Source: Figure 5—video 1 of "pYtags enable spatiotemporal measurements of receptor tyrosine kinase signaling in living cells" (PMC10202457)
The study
The authors develop live-cell fluorescent reporters for the activity of a chosen receptor tyrosine kinase. A tyrosine-containing tag from immune-cell proteins is fused to the receptor's C-terminal tail, and a fluorescent tandem SH2 protein, designed to bind that tag when phosphorylated, is expressed in the same cell.

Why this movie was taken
It tests a second tag/reporter pair beside the first. Live NIH3T3 mouse fibroblasts carry both reporters: Clover-VISH2 (SH2 domains of Vav and ITK) and iRFP-ZtSH2 (tandem SH2 of ZAP70). They also express EGFR fused to TagBFP (not shown) and three repeats of either a SLP76 region or the CD3ε motif. Cells are treated with EGF, 100 ng/mL; the exact moment of addition is not marked. Four greyscale confocal panels: top row EGFR-SLP76, bottom row EGFR-CD3ε; left VISH2, right ZtSH2, showing the same cells within a row. Brightness shows where each reporter is. Printed clock 00:00 to 04:40 (read as min:s), about 20 s between distinct frames. Scale bar 30 µm.

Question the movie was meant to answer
Does the distribution of each reporter within the cells change during EGF treatment, and does this depend on the tag on EGFR?

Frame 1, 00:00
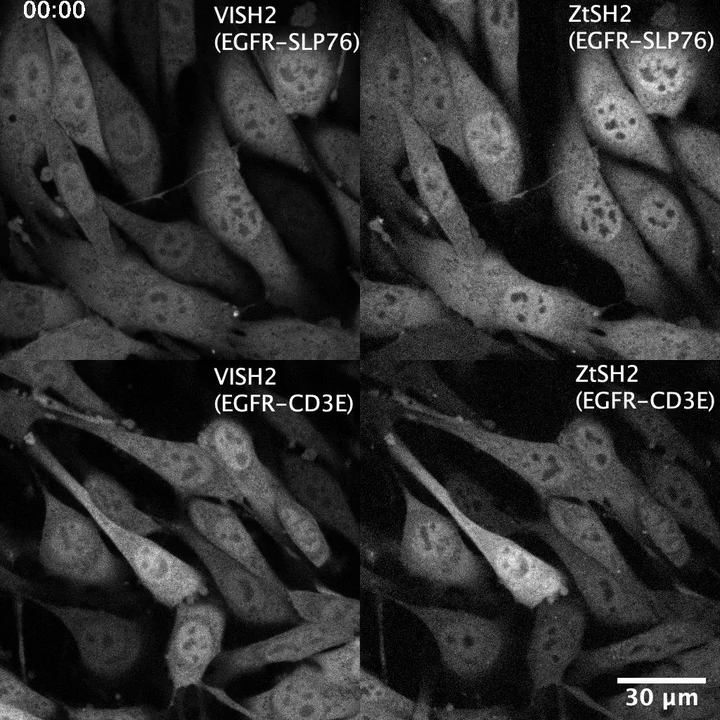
These fibroblasts carry a receptor whose activity is to be read out by where two soluble proteins sit. EGFR spans the plasma membrane; when EGF binds, receptors dimerise and their kinase domains phosphorylate tyrosines on the partner's tail, which here should include the added tag. SH2 domains bind phosphotyrosine in a particular sequence context. ZAP70's tandem SH2 normally grips the doubly phosphorylated ITAM of T-cell receptor chains such as CD3ε, whereas the Vav and ITK SH2 domains recognise phosphotyrosines in the adaptor SLP76. Because every cell line makes both reporters but only one tag, the experiment asks whether each reporter is drawn from the cytosol only to its own partner, or also to the other tag or to EGFR's native phosphotyrosines.

At this point the receptors appear largely unphosphorylated at the tags, since both reporters fill cytoplasm and nucleus in both lines, with no bright rim at cell edges. Nucleoli exclude them and stand out as dark patches. Many nuclei are brighter than their cytoplasm, to a similar degree for the two reporters, so both keep a freely mobile nuclear pool. Cells differ widely in brightness, probably through expression level; each cell is therefore best compared with itself. EGFR is not shown, so its location must be inferred.

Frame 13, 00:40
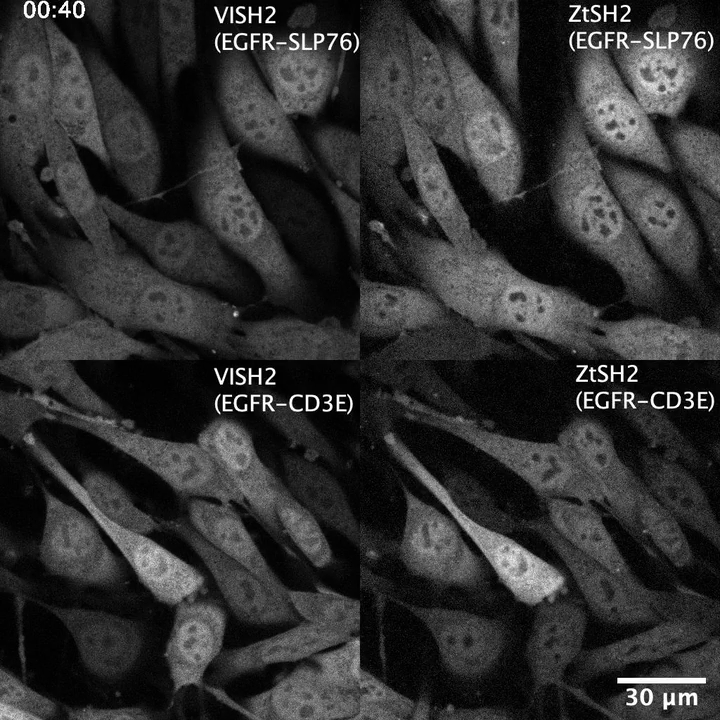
The tagged receptors still offer the reporters few phosphorylated docking sites. Over these 40 seconds VISH2 and ZtSH2 remain spread through cytoplasm and nucleus in both lines, with no rim forming at cell edges and no nucleus or cytoplasm clearly dimming. Slow delivery is an unlikely reason: soluble proteins of this size generally cross a fibroblast's cytoplasm in seconds, so cytosolic reporter should soon reveal abundant new sites at the membrane. Either EGF has not yet reached the cells, or too few tags are phosphorylated to deplete the soluble pool visibly. The movie cannot separate these, but the steady pattern serves as a baseline for each cell.

The cells are not static. The brightest EGFR-CD3ε cell remodels the small lobed protrusions at its broad end, and both reporters simply follow its outline. This is probably ordinary actin-driven edge movement; without recruitment there, it is no evidence of receptor activation.

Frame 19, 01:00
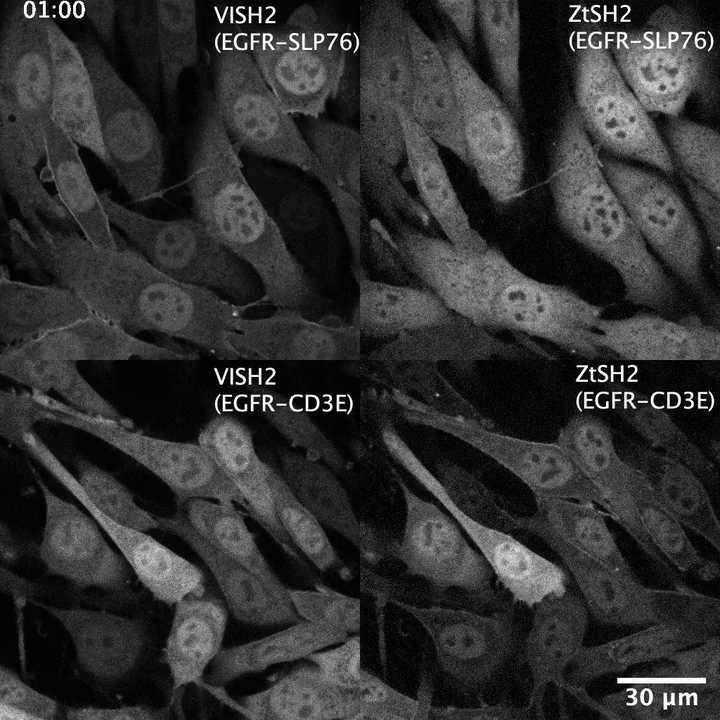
EGFR has now become active, and each reporter is moving to its own tag. In most EGFR-SLP76 cells VISH2 has left the cytosol, which loses about a quarter of its signal in the clearest cells, and lines many cell edges and contacts between neighbours, as expected if EGF-bound receptors have phosphorylated the SLP76 repeats. ZtSH2 in those same cells keeps its diffuse pattern. In the EGFR-CD3ε cells the preference reverses: ZtSH2 dims in the cytoplasm and outlines several cells faintly, while VISH2 stays largely spread out. Both fields also jolt and refocus slightly in this interval, but a focus change would alter both reporters alike. Opposite behaviour within the same cells therefore points to selective binding, and argues against strong binding to EGFR's native phosphotyrosines.

Nuclei now stand out against the depleted cytoplasm in the responding channels. The membrane probably captures cytosolic reporter faster than the nuclear pool can drain through nuclear pores, so the nucleus lags.

Going from no visible response to clear depletion within one 20 s interval, together with the jolt, suggests that EGF reached the cells around this time, though its addition is unmarked.

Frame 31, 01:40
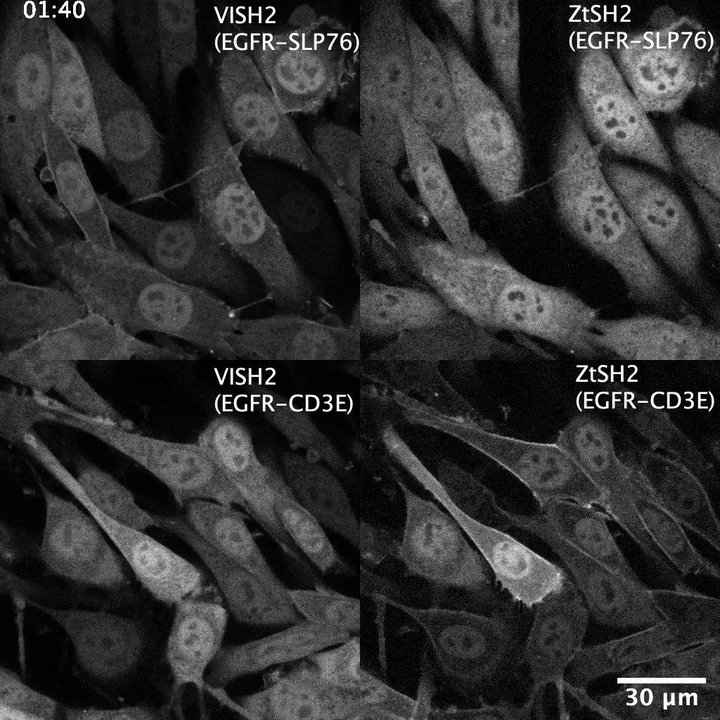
EGFR activation is now producing more occupied docking sites in the EGFR-CD3ε cells, and their cytosolic ZtSH2 pool drops to little more than half in the strongest responders. ZtSH2 rims sharpen over these 40 seconds as the cytoplasm darkens. The brightest cell shows this late: almost no rim at 01:00, then a clear outline around cytoplasm that has lost about a third of its signal. It probably holds so much reporter that bound molecules were at first masked by unbound ones. ZtSH2-responding nuclei are already roughly a tenth to a quarter dimmer, consistent with nuclear reporter slowly draining toward the membrane.

In the EGFR-SLP76 cells, VISH2 had already left most of the cytosol by 01:00 and changes less; it stays at edges and contacts. The mismatched reporters remain diffuse, so specificity holds as signalling builds.

The cortex now responds too. One EGFR-SLP76 cell throws out a ruffled margin, the large elongated EGFR-SLP76 cell raises faint folds along both sides of one end, and a small EGFR-CD3ε cell starts folds where it faces the brightest cell. EGF commonly drives such ruffling through PI3K and Rac, but neither is measured here. Mismatched ZtSH2 in EGFR-SLP76 folds probably reflects cytoplasm filling them rather than binding. Small bright VISH2 spots, absent from ZtSH2, also appear inside the ruffling cell, so some matched reporter gathers on small structures.

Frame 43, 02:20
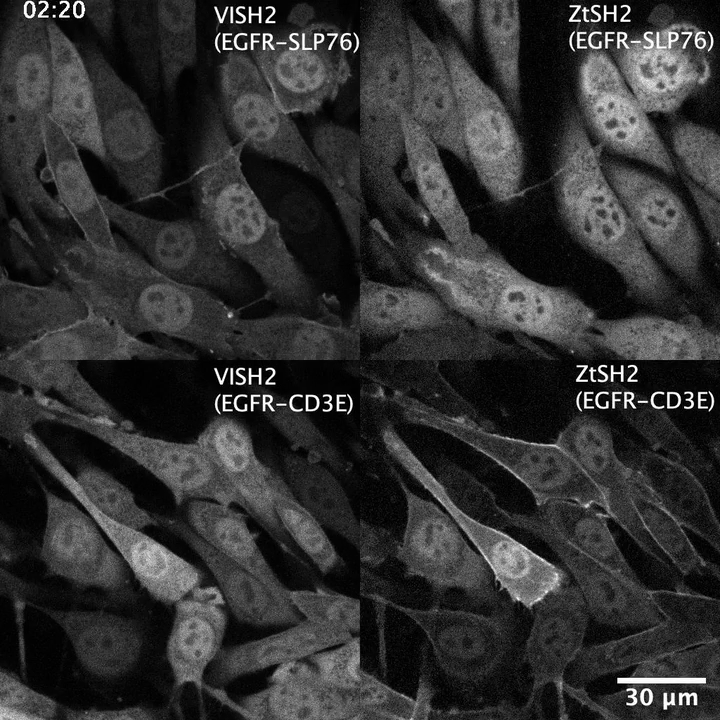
EGFR signalling is now reshaping the actin cortex of several cells while tag occupancy builds more slowly. In the large elongated EGFR-SLP76 cell, the folds that flanked one end at 01:40 thicken by 02:00 and draw together into an irregular loop around a dark hollow by 02:20. Elsewhere in that field, the ruffled margin of the first responding cell condenses into a curl, and the cell beside it gains a thick arc at one end. A small EGFR-CD3ε cell raises lobed folds where it faces the brightest cell. EGF can drive such peripheral and circular dorsal ruffles through PI3K and Rac in fibroblasts; the loop may be the dorsal kind, but actin is not labelled.

The folds appear with both reporters in the elongated cell, broader with mismatched ZtSH2 and as finer lines with VISH2. They probably fill with cytoplasm, where the mismatched pool is still undepleted, while VISH2 may also bind their membrane. Specific binding of the mismatched reporter is less likely, because ordinary edges gain no comparable rim.

Matched recruitment persists. ZtSH2 outlines EGFR-CD3ε cells more distinctly, although their cytoplasm is hardly darker than at 01:40; their nuclei keep dimming and are a likely source of the extra bound reporter. VISH2 edges in EGFR-SLP76 cells change little, suggesting that recruitment is nearing balance there.

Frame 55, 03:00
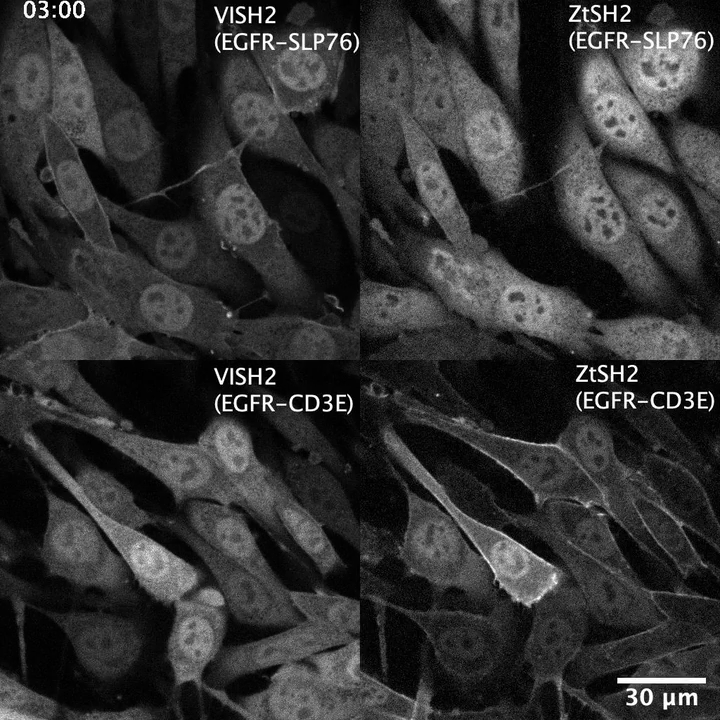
Cytosolic recruitment to EGFR has settled while the ruffles it probably triggered pass their peak. Cytosolic ZtSH2 in most responding EGFR-CD3ε cells is hardly lower than at 01:40, yet nuclei keep losing ZtSH2 and the rim of the long cell above the brightest one still gains. The membrane is probably now filled by reporter released from the nucleus and passing through a nearly constant cytosolic pool. VISH2 edges in most EGFR-SLP76 cells barely change, though VISH2 still builds along a thin process that bridges cells, where ZtSH2 stays flat. There is no visible sign that the tags are losing phosphate. Both mismatched reporters remain diffuse.

The cortex changes faster. In the elongated EGFR-SLP76 cell, the loop of folds narrows by 02:40 and is smaller and fainter by 03:00, around a shrinking dark hollow. Inward closure within about a minute favours a circular dorsal ruffle, a structure that contracts and collapses into macropinosomes in other cells [PMC5481797]; no separate vesicle is resolved yet. The ruffled margin and arc of the two other cells also subside, and the small EGFR-CD3ε cell's folds merge into one smooth lobe. Because these folds fade while matched reporter stays bound, ruffling looks like a transient output, not a direct readout of tag occupancy.

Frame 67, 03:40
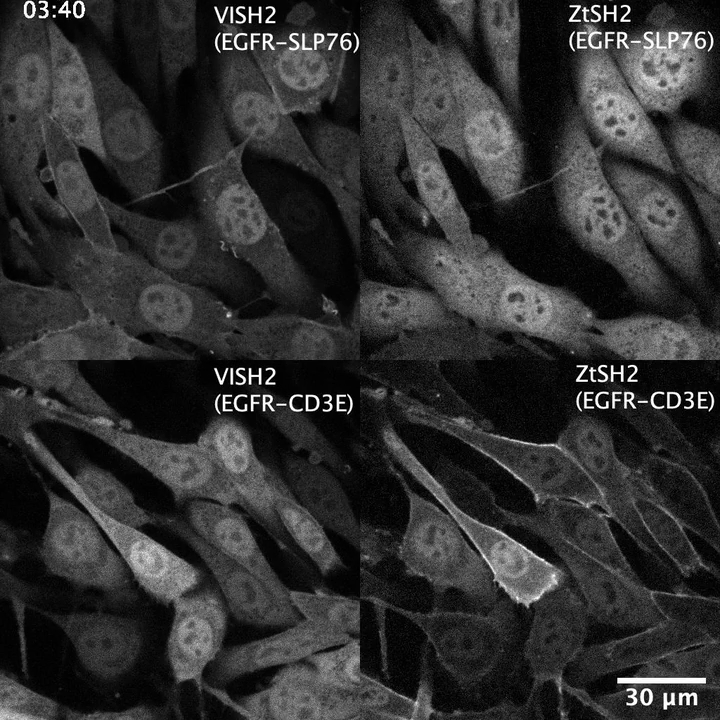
EGFR's tags remain occupied while the cortex finishes relaxing, and one dorsal ruffle appears to have swallowed fluid. In the elongated EGFR-SLP76 cell, the loop closes to a dark slit by 03:20; at 03:40 the folds are almost gone and a discrete dark spot about 1.5-2 µm across remains where the hollow was. A fluid-filled macropinosome would exclude reporter in just this way, and collapse of circular dorsal ruffles is known to form them [PMC5481797]. No fluid marker confirms it, and the smaller dark spots in the already mottled cytoplasm cannot be traced individually. The small EGFR-CD3ε cell's lobe shrinks at 03:20 and has largely merged back into the cell body by 03:40, as if actin support had been withdrawn.

Matched recruitment barely changes: ZtSH2 still outlines EGFR-CD3ε cells around dim cytoplasm while their nuclei continue to dim, and VISH2 still marks edges of EGFR-SLP76 cells. The mismatched reporters stay diffuse. Steady rims suggest that kinase activity still offsets phosphatases. Reporter binding may shield the tags only partly, since a phosphatase can speed the release of ZAP70's tandem SH2 from its peptide [PMC8892339].

Bright VISH2 spots now lie inside the ruffling, central and elongated EGFR-SLP76 cells, with no ZtSH2 counterpart. They could be endosomes carrying tagged EGFR or small membrane folds; EGFR itself is not shown.

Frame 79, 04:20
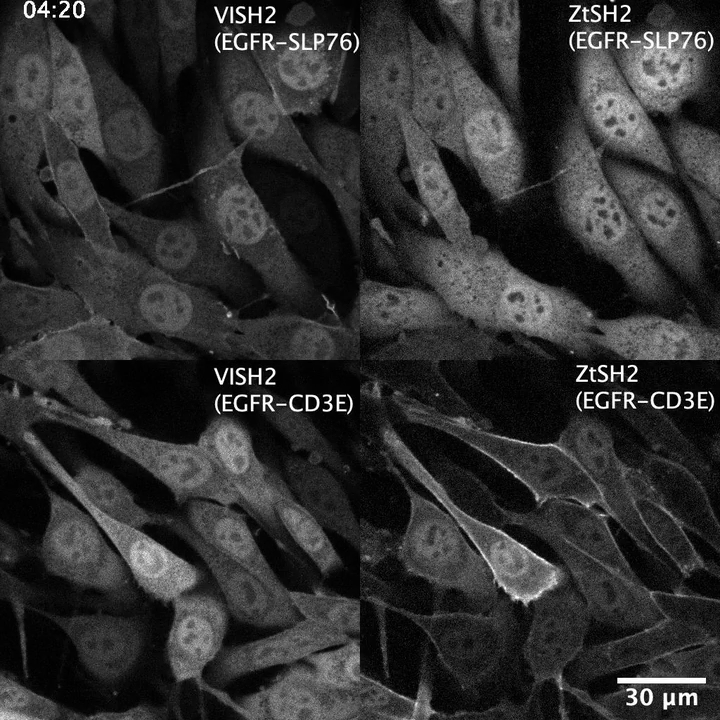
The tagged receptors stay occupied, and the nucleus continues to supply the slowest part of the response. In the brightest EGFR-CD3ε cell, the ZtSH2 rim holds while the nucleus, which has dimmed steadily since about 01:00, falls to about two thirds of its starting signal; in the long cell above it, nuclear ZtSH2 is down by nearly half. VISH2 in those same nuclei stays at or slightly above its starting level, so a focus shift is unlikely. The probable cause is a shifted balance: with cytosolic reporter bound at the membrane, nuclear ZtSH2 leaks out through the pores faster than it returns. VISH2 nuclei in EGFR-SLP76 cells behave differently and mostly stay within a few per cent of their start, despite a depleted cytosol.

Elsewhere little changes. Matched rims persist and mismatched reporters remain diffuse, so each tag still selects its own reporter more than three minutes after the first response. The ruffles have not returned. The dark spot left by the closed loop in the elongated EGFR-SLP76 cell stays where it formed, as a sealed macropinosome might. Small bright VISH2 spots persist inside EGFR-SLP76 cells without ZtSH2 counterparts. Early endocytosis of tagged receptors is one possible reading, since in other cells an EGFR-binding SH2 protein, VAV2, reaches the membrane within 1-3 min of EGF and endosomes later [PMC11828472].

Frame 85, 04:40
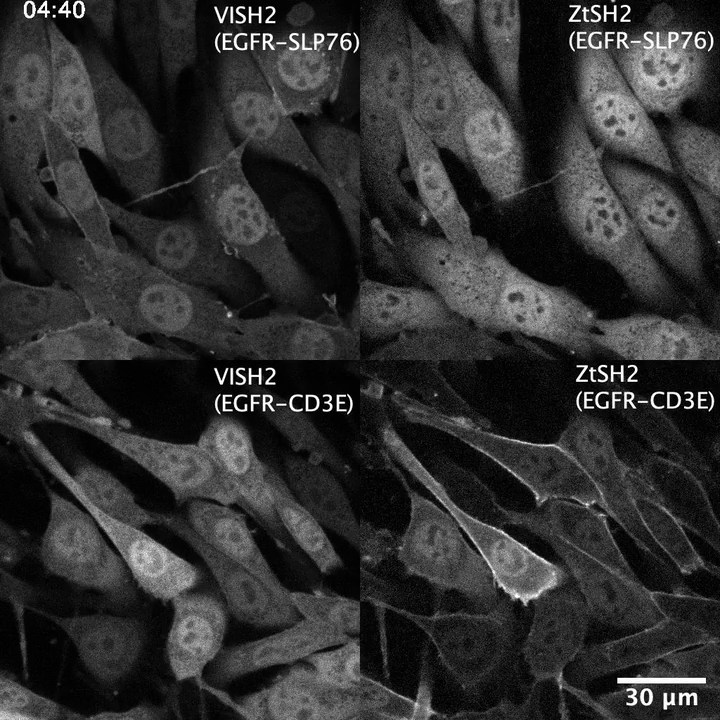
The receptor-reporter system holds to the end of the movie. ZtSH2 still rims EGFR-CD3ε cells and VISH2 still marks the edges of EGFR-SLP76 cells, with no clear gain or loss over these 20 seconds. The mismatched reporters remain diffuse, so within this window redistribution depends on the tag, and binding to EGFR's native phosphotyrosines is too weak to see.

The end state differs between cells. The EGFR-CD3ε cell beside the brightest one keeps most ZtSH2 in its cytoplasm, with little rim, and its nucleus has lost only about a quarter; the elongated cell above has a sharp outline around cytoplasm and nucleus that have lost nearly half. The ratio of receptor to reporter probably sets this: few receptors deplete little of the pool, whereas abundant ones capture most of it. Uneven EGF access is less likely among such close neighbours, but EGFR-TagBFP would be needed to decide.

In several EGFR-SLP76 cells VISH2, but not ZtSH2, still marks small bright spots inside the cell outline, and the elongated cell keeps its dark, macropinosome-like spot. Both suggest that membrane has begun to move inward, but neither identifies internalised EGFR. Signal shutdown, if it follows, lies beyond this recording.

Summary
EGF-bound EGFR phosphorylates tyrosines on its tail, here including the added tag, and SH2 reporters that fit those phosphotyrosines move from cytosol to membrane. Until 00:40 both reporters filled cytoplasm and nucleus in both lines, so few tags were occupied. By 01:00 EGFR had probably become active: VISH2 left the cytosol for the edges of EGFR-SLP76 cells, and ZtSH2 began outlining EGFR-CD3ε cells. Cytosolic VISH2 was mostly near its new level at once; cytosolic ZtSH2 approached its own by about 01:40. ZtSH2 nuclei then drained steadily to roughly half to three quarters of their start by 04:40, while some rims kept gaining to 03:40 or later, as expected if nuclear reporter feeds the membrane through the pores. Meanwhile several cells ruffled from about 01:20-01:40, with folds conspicuous at 02:20 and mostly gone by 03:40, while matched reporter stayed bound. One loop closed onto a dark, macropinosome-like spot. Small bright VISH2 spots appeared inside some EGFR-SLP76 cells, possibly early endosomes.

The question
Yes: the distribution changes during EGF treatment, and the change depends on the tag. Comparing 00:40 with 01:00, 02:20 and 04:40, VISH2 moves from cytosol to edges in EGFR-SLP76 cells while ZtSH2 stays diffuse; in EGFR-CD3ε cells ZtSH2 moves and VISH2 stays diffuse. The fields refocus slightly at 00:40-01:00, but since both reporters share each cell, altered shape or focus cannot easily explain opposite behaviour. The movie answers clearly for these fields and this window. It only partly ties the response to EGFR kinase activity: EGFR is not shown, EGF addition is unmarked, and there is no inhibitor or untagged-receptor control. A companion movie of ZtSH2 with EGFR-CD3ε helps, because gefitinib after EGF returns much of the reporter to the cytosol; that was not tested here for VISH2. Weak cross-binding could also go unseen.

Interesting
1. Ruffles rise and fade within about two minutes while matched reporter stays bound, and the loop in the elongated EGFR-SLP76 cell closes onto a dark spot about 1.5-2 µm across that persists from 03:40. It is probably a macropinosome. I am confident of the timing and position, but not of EGF as the cause. Image actin and a fluid dye, with and without EGFR inhibitor.

2. ZtSH2 nuclei in EGFR-CD3ε cells drain by about a quarter to a half, whereas VISH2 nuclei in most EGFR-SLP76 cells stay within a few per cent of their start despite dim cytoplasm. VISH2 may exchange more slowly across pores, or bind nuclear partners. Confident of the difference, since the mismatched reporters show little bleaching; not of the cause. Photobleach nuclei before and after EGF to compare exchange.

3. Bright VISH2 spots, absent from ZtSH2 in the same cells, appear inside several EGFR-SLP76 cells from about 01:40. They could be endosomes with phosphorylated receptor, or membrane folds. Moderately sure they are specific to the matched reporter; unsure what they are. Image EGFR-TagBFP and an endosome marker together with VISH2.

